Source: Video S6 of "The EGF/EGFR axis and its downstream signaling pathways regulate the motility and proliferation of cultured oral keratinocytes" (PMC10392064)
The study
The authors grow primary oral keratinocytes from patients' oral mucosa without serum or feeder cells. They change growth supplements, use siRNA, or add inhibitors of the EGF receptor and of signalling proteins downstream of it, then measure cell movement and population doubling time.

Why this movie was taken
It is one of a set with one culture condition per movie. Here the cells are in basal medium with 1 ng/mL EGF and 200 nM LLL12, an inhibitor of STAT3 phosphorylation. Other movies show basal medium without EGF, with EGF alone, or with EGF plus another inhibitor. Single grey panel, apparently phase contrast, with no fluorescent marker. The methods give a 4x objective and one image every 15 min for 24 h, begun about 36 h or more after the inhibitor was added. No scale bar or clock is visible.

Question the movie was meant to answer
How do the cells and groups of cells move, and does their number change, over a day with this inhibitor present?

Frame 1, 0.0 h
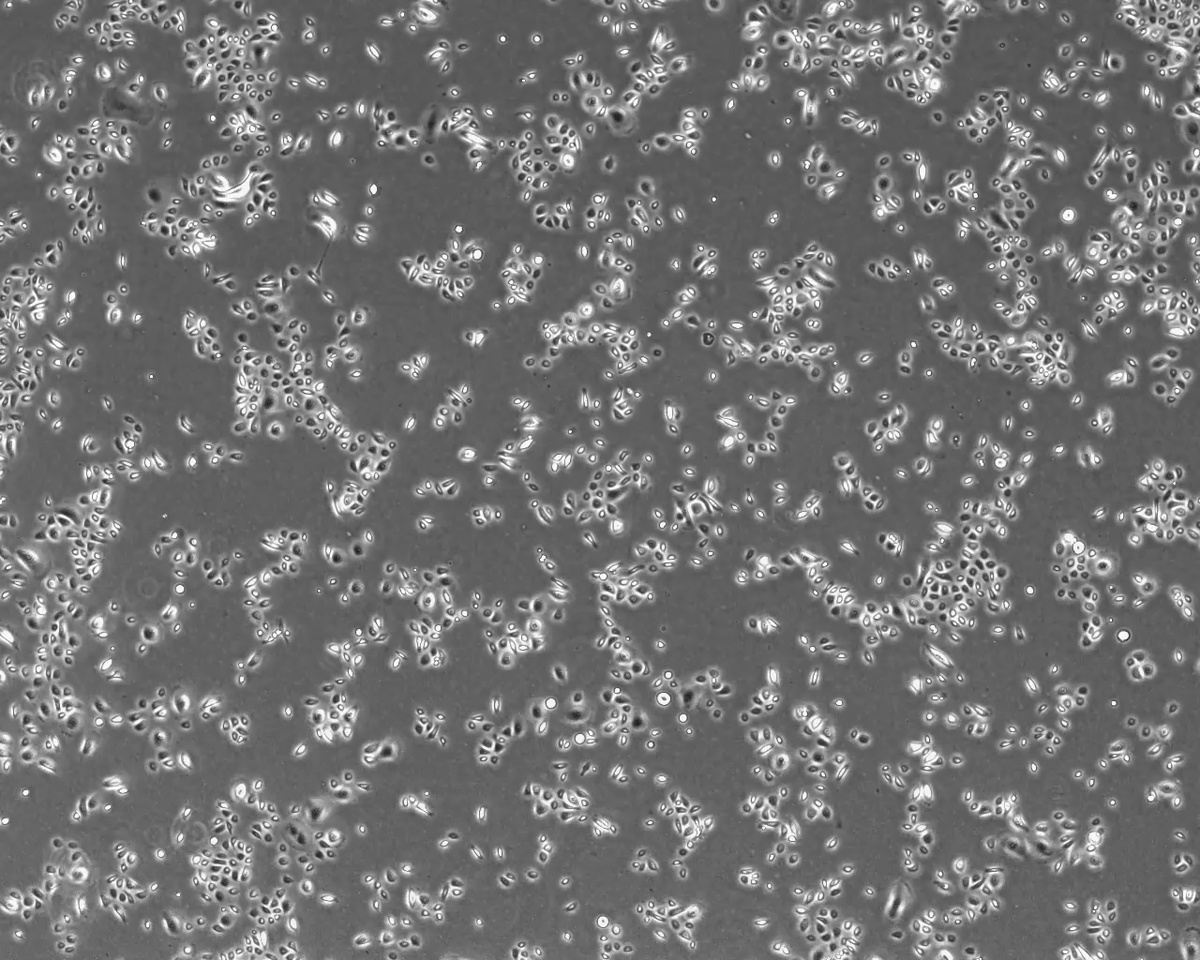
These are primary human oral keratinocytes, the cells that renew the lining of the mouth, growing on a dish without serum or feeder cells. In keratinocytes generally, EGF binding to its receptor activates ERK, PI3K–Akt and STAT3 pathways that support proliferation and the protrusion and adhesion turnover needed for crawling, while cadherin junctions and desmosomes decide whether neighbours move together or separately. Here EGF is present but LLL12 is meant to block STAT3 phosphorylation, so the movie asks how much migration and division persist without that branch. The drug has already acted for 36 h or more, so this is an adapted state rather than the onset of inhibition.

The culture is alive and subconfluent: cells sit in loose islands and branching chains, with many singles and pairs between them and ample bare substrate to crawl into. Many cells are compact ovals or spindles with bright phase halos, suggesting modest spreading; a few are much larger and flatter, probably differentiating or senescent. Close pairs may be recent daughters, or cells that met. The scattered round, very bright cells could be in mitosis or detaching and dying. A single frame shows neither speed nor cohesion, so those depend on what follows.

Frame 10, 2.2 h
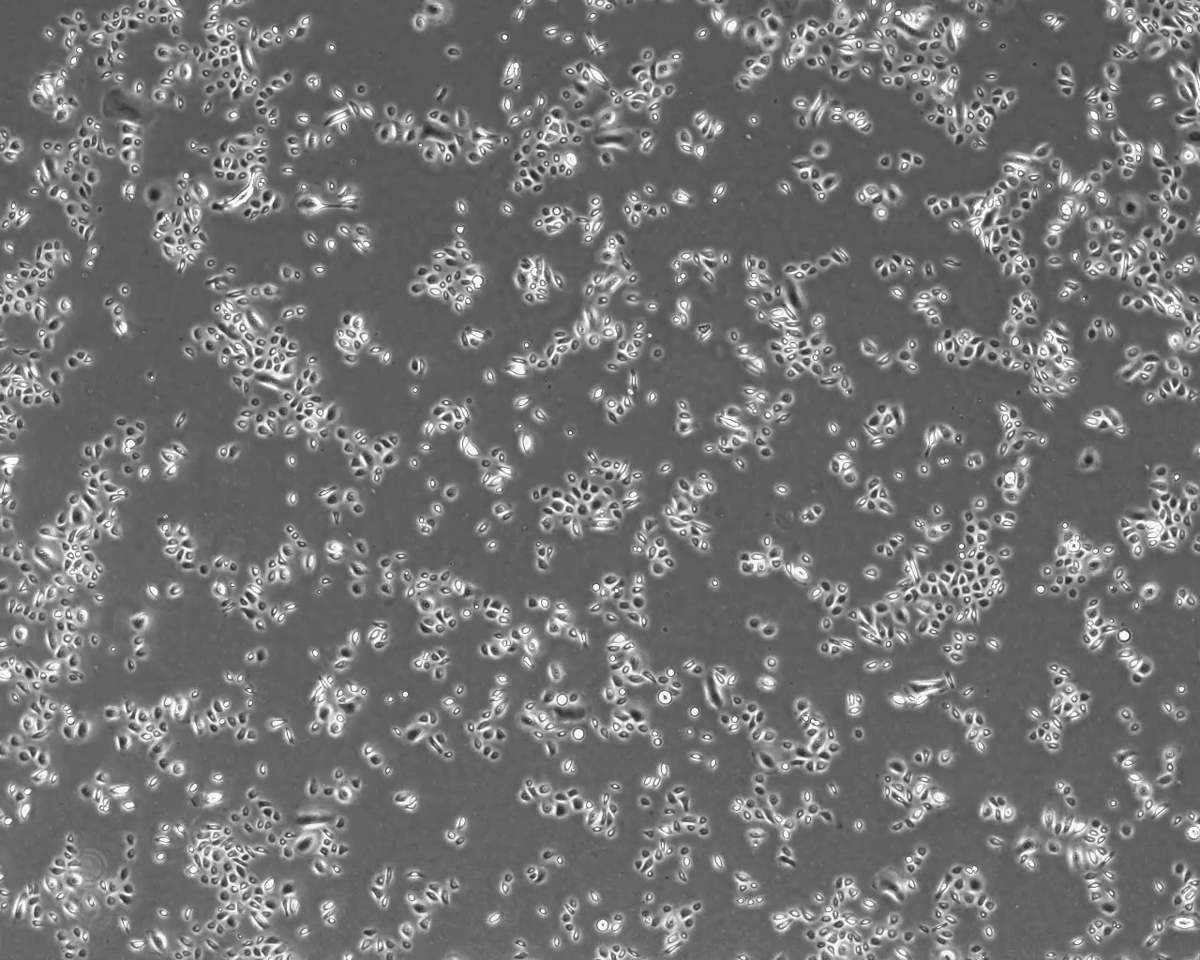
The keratinocytes are strongly motile despite LLL12: within about two hours many cells have moved several cell lengths, and few small groups keep their original arrangement. So if STAT3 phosphorylation is blocked as intended, crawling does not require it; EGF receptor signalling through ERK or PI3K–Akt probably sustains protrusion and adhesion turnover.

The movement shows no shared direction. Singles and pairs meet and gather into small clusters, while some islands tighten or stretch into bands with elongated cells lying side by side. Contacts are therefore being made and remodelled, probably through cadherins, though simple crowding could contribute. One cell loses its long trailing process within the first half hour and later lies stretched along a new axis, consistent with rear release and repolarisation.

The cells are also dividing. One bright round cell among loose cells near the left side cleaves into two at about 0.8 h; the daughters flatten by 1.5 h and crawl apart by 2.2 h. Other bright round cells stay round and in place throughout, longer than a typical mitosis, so those are more likely dying or dead. Large flat cells hardly travel. Cell number has risen by only a few per cent.

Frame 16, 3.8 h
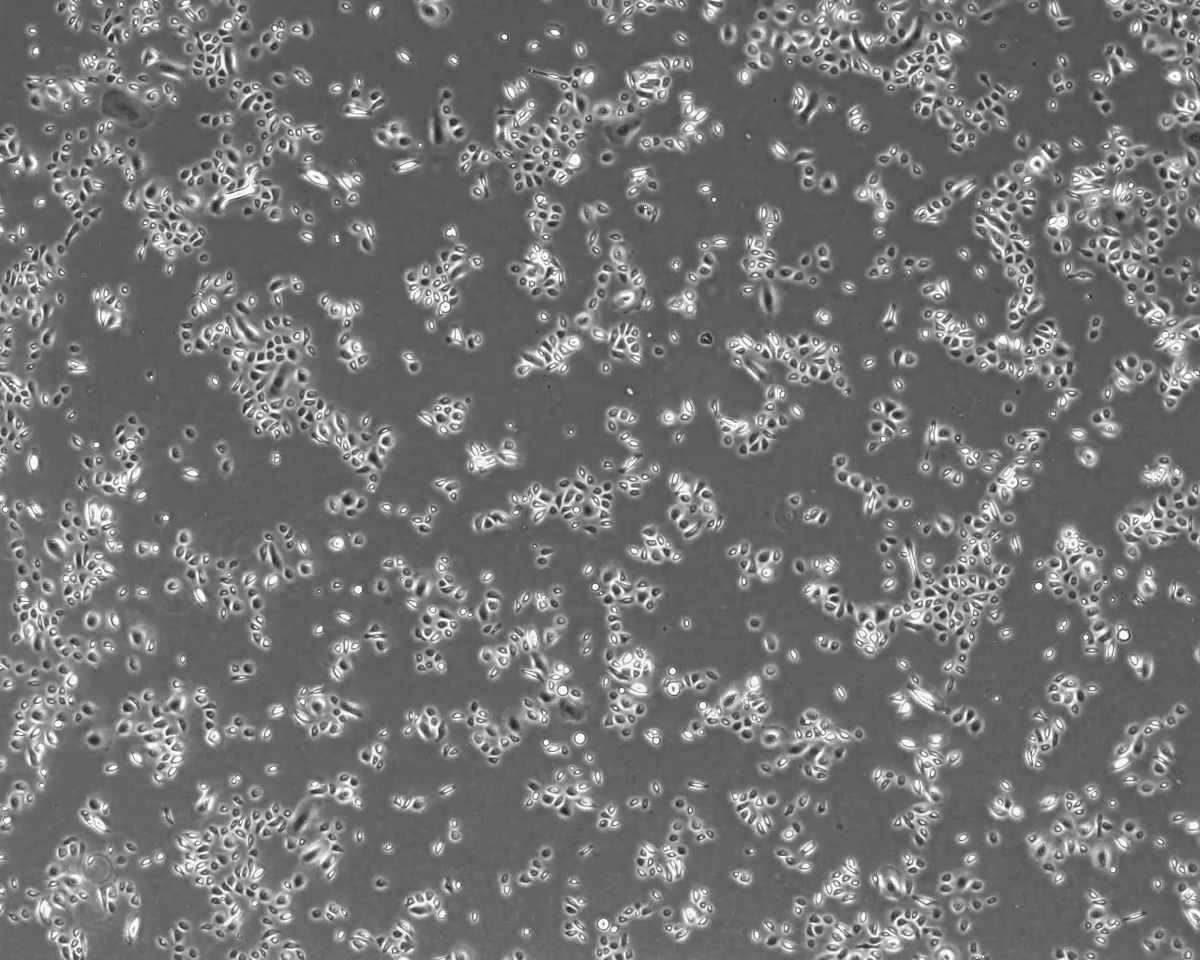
The keratinocytes keep migrating, and local movement is now sorting them into more compact groups. Cells in small clusters travel and reshape together. One loose set of spindles gathers within about an hour into a tight side-by-side bundle and stays bundled, while a neighbouring chain parts from adjoining cells and condenses into a short band of aligned cells. Broader substrate lies open between many groups, yet some singles and pairs still roam.

The groups are not fixed. One small island draws out lengthwise, then rounds up again, while another holds its place as cells inside it rearrange; a larger island spreads into a band. Such cohesion with fluidity suggests cadherin contacts that hold while actomyosin and substrate traction shift the cells, though alignment could also come from packing. Crawling and cohesion therefore both persist in LLL12, but only the EGF-alone movie can show whether either is reduced.

The bright round cells are of two kinds. One that rounds up by about 3.0 h cleaves into a pair at 3.5 h, so it was in mitosis, whereas several others neither spread nor divide, supporting the dying or dead reading. Cell number is only about 5% above the start.

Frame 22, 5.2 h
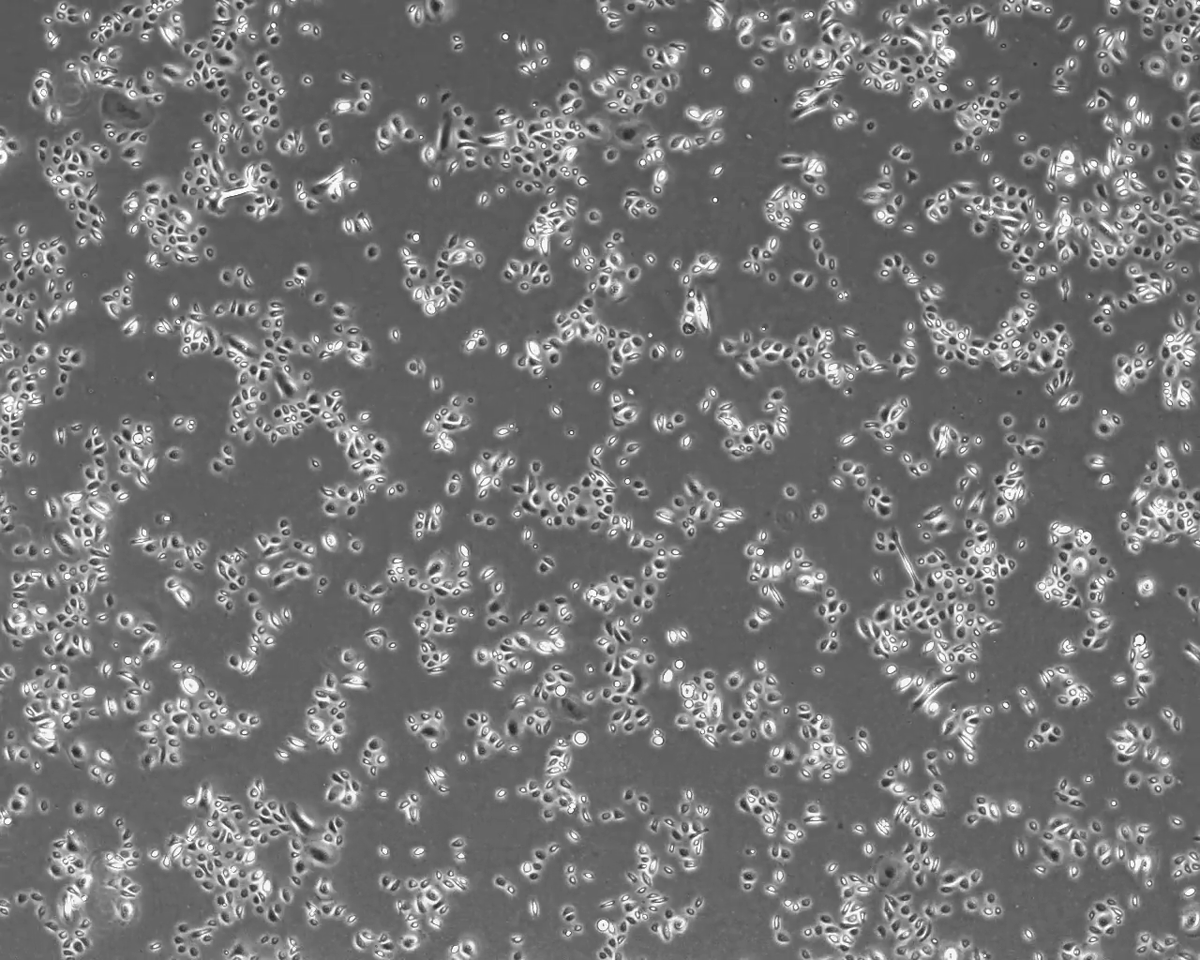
The keratinocyte groups keep exchanging cells and breaking and re-forming links, so cohesion here is dynamic. The largest central island shows this best. Its side arm thins and parts from it between about 4.5 and 5 h, leaving a loose string of small groups, while the chain on its opposite side shortens as the main body broadens. Probably cells crawling in different directions load the narrow links until cadherin contacts give way, although cells simply walking out of the arm would look similar.

Nearby, spindle-shaped cells swing to a new axis and line up side by side, whereas a very long thin cell at the island edge hardly moves. Elsewhere a compact ring of cells opens into a loose patch and another group stretches into a chain. The earlier impression of sorting into compact groups was therefore too one-directional.

Migration shows no obvious slowing under LLL12. Division continues: one cell is round from 4.0 h and has cleaved by about 4.8 h, although some other bright round cells remain inert. Cell number has risen by less than a tenth.

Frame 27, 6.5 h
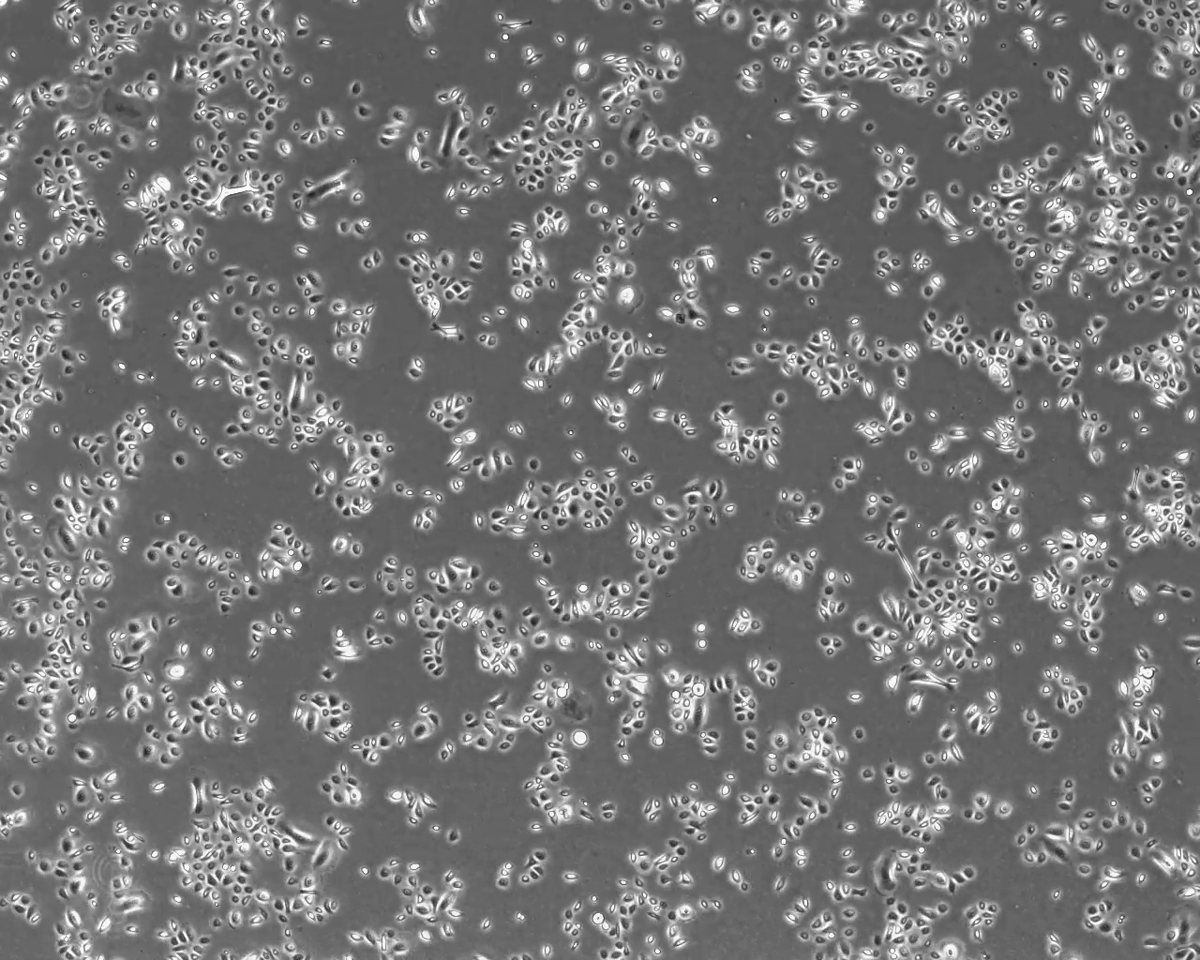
The keratinocytes continue to remodel their islands in LLL12, and neighbouring groups respond differently. Beside the dense upper-right island, a U-shaped chain flattens into a thicker band as its raised arms shorten. By about 6 h a thin bridge of cells nearly joins it to the next chain, but the two stay distinct at 6.5 h. Over the same period the dense island's side arm breaks up, leaving a few elongated cells outside, while its main body loosens and gaps open between cells.

Probably actomyosin tension and cadherin adhesion draw the chain together, while outward crawling loosens the island; independent cell movements could produce both results. Junctions therefore seem to hold briefly rather than lock cells into a stable sheet.

The long thin cell at the lower-right island stays anchored while small cells rearrange around it, suggesting stronger or slower-turning adhesions. Some bright round cells stay inert. Net growth has begun slowly: cell number is nearly a tenth above the start, and the area the cells occupy has risen from about 53% to 58% of the field.

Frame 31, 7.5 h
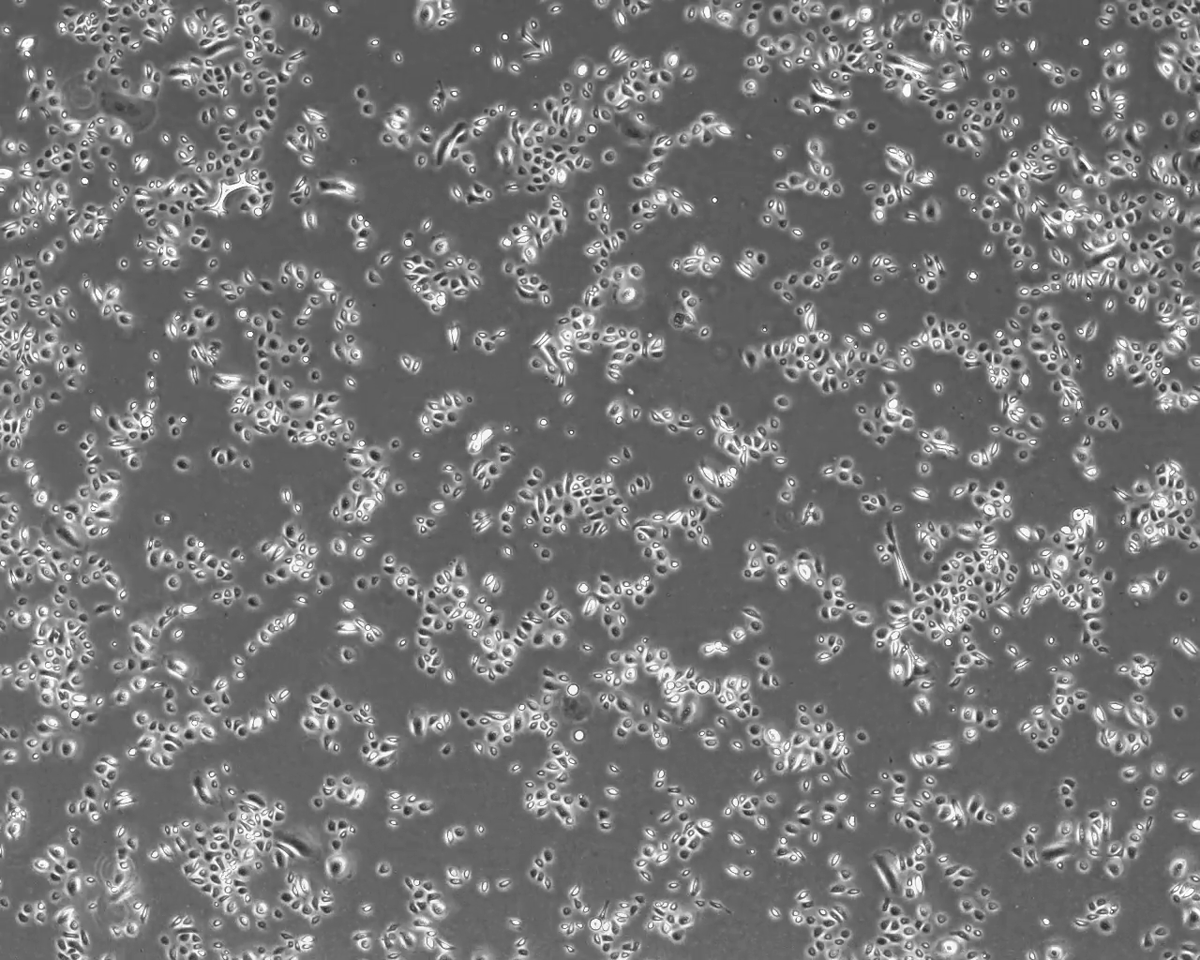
The keratinocyte islands are now linking into a network as often as they break apart, so neither cohesion nor scattering wins under LLL12. Cells strung between the two right-hand chains draw them almost end to end, narrowing the gap left at 6.5 h. The right-hand chain also bends into an arc: one arm grows downward while cells at its top reach toward the dense island, whose lower edge gains a row of side-by-side cells. In the centre, the curved chain parts. Its lower cells remain a separate cluster, while its upper arm connects with the neighbouring island.

Probably protrusive cells at the ends meet and form cadherin contacts while traction elsewhere pulls weaker links open; chance encounters between fast-crawling cells could build the same pattern.

The long thin cell stays anchored at its island edge, and some bright round cells remain inert. Migration shows no obvious slowing. Divisions now add up: a cell near the right margin rounds by 7.0 h and is a daughter pair by 7.5 h, and cell number is a little over a tenth above the start.

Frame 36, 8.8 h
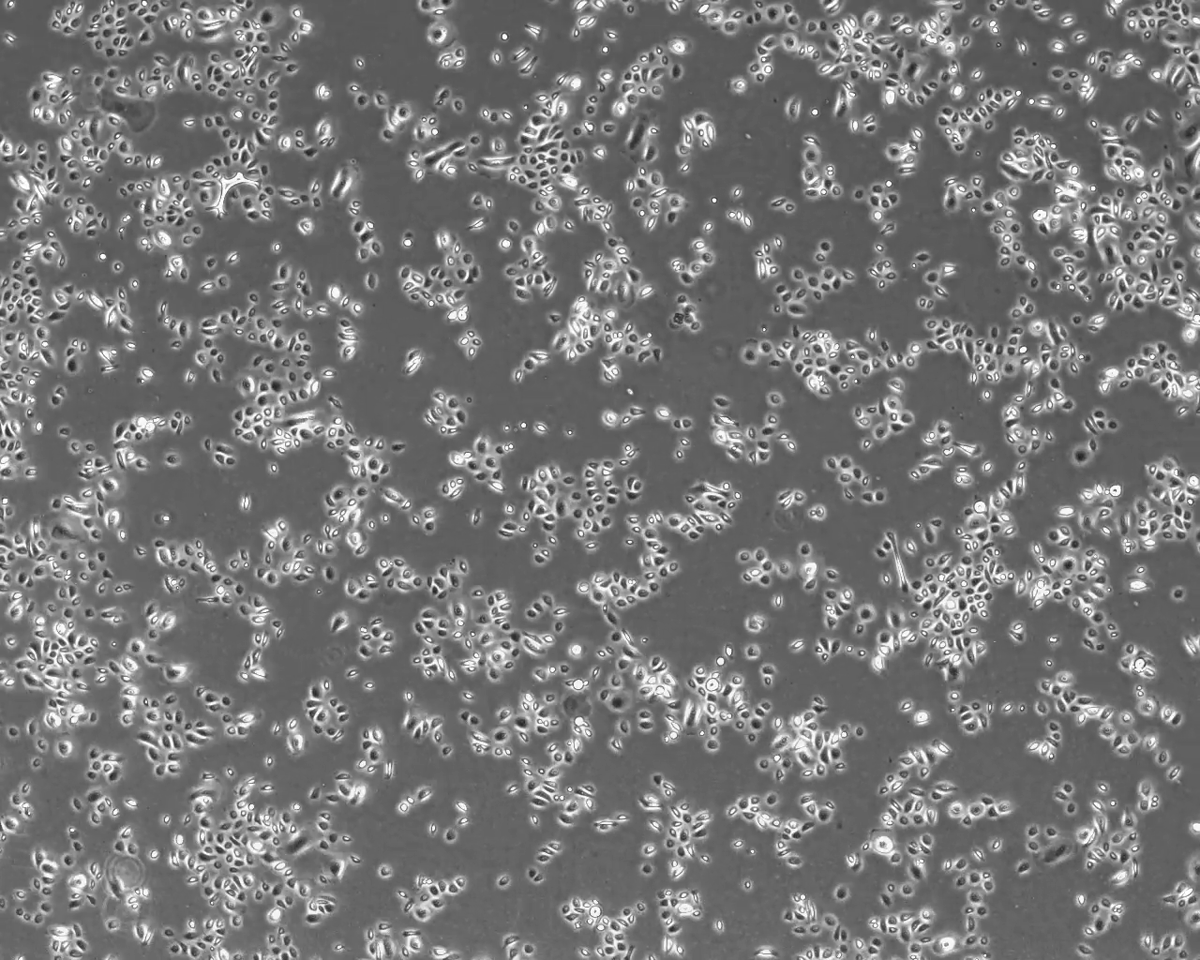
The keratinocytes keep reworking their network in LLL12, and links prove short-lived. The right-hand arc opens: its upper part thickens into a band, while cells from its lower arm string out toward the island holding the long thin cell, nearly bridging them by 8.8 h. The row of side-by-side cells under the dense island, seen at 7.5 h, disperses within about half an hour, yet on that island's other flank loose cells gather into a compact, rounded cluster. The neighbouring left chain also bunches up, and its narrow gap to the arc repeatedly closes and reopens.

In the centre, the upper cells separate from the zigzag chain, while stretched cells at its lower end reach toward the band below. Probably crawling cells pull on cadherin contacts, and those that hold become elongated bridges; chance encounters could look similar.

The long thin cell stays anchored. At the left side, two separate rounded cells each cleave into a pair at 8.0 h, and cell number is about an eighth above the start. Movement is easing slightly: at equal crowding, steps between frames are about a tenth to a fifth shorter than in the first hour.

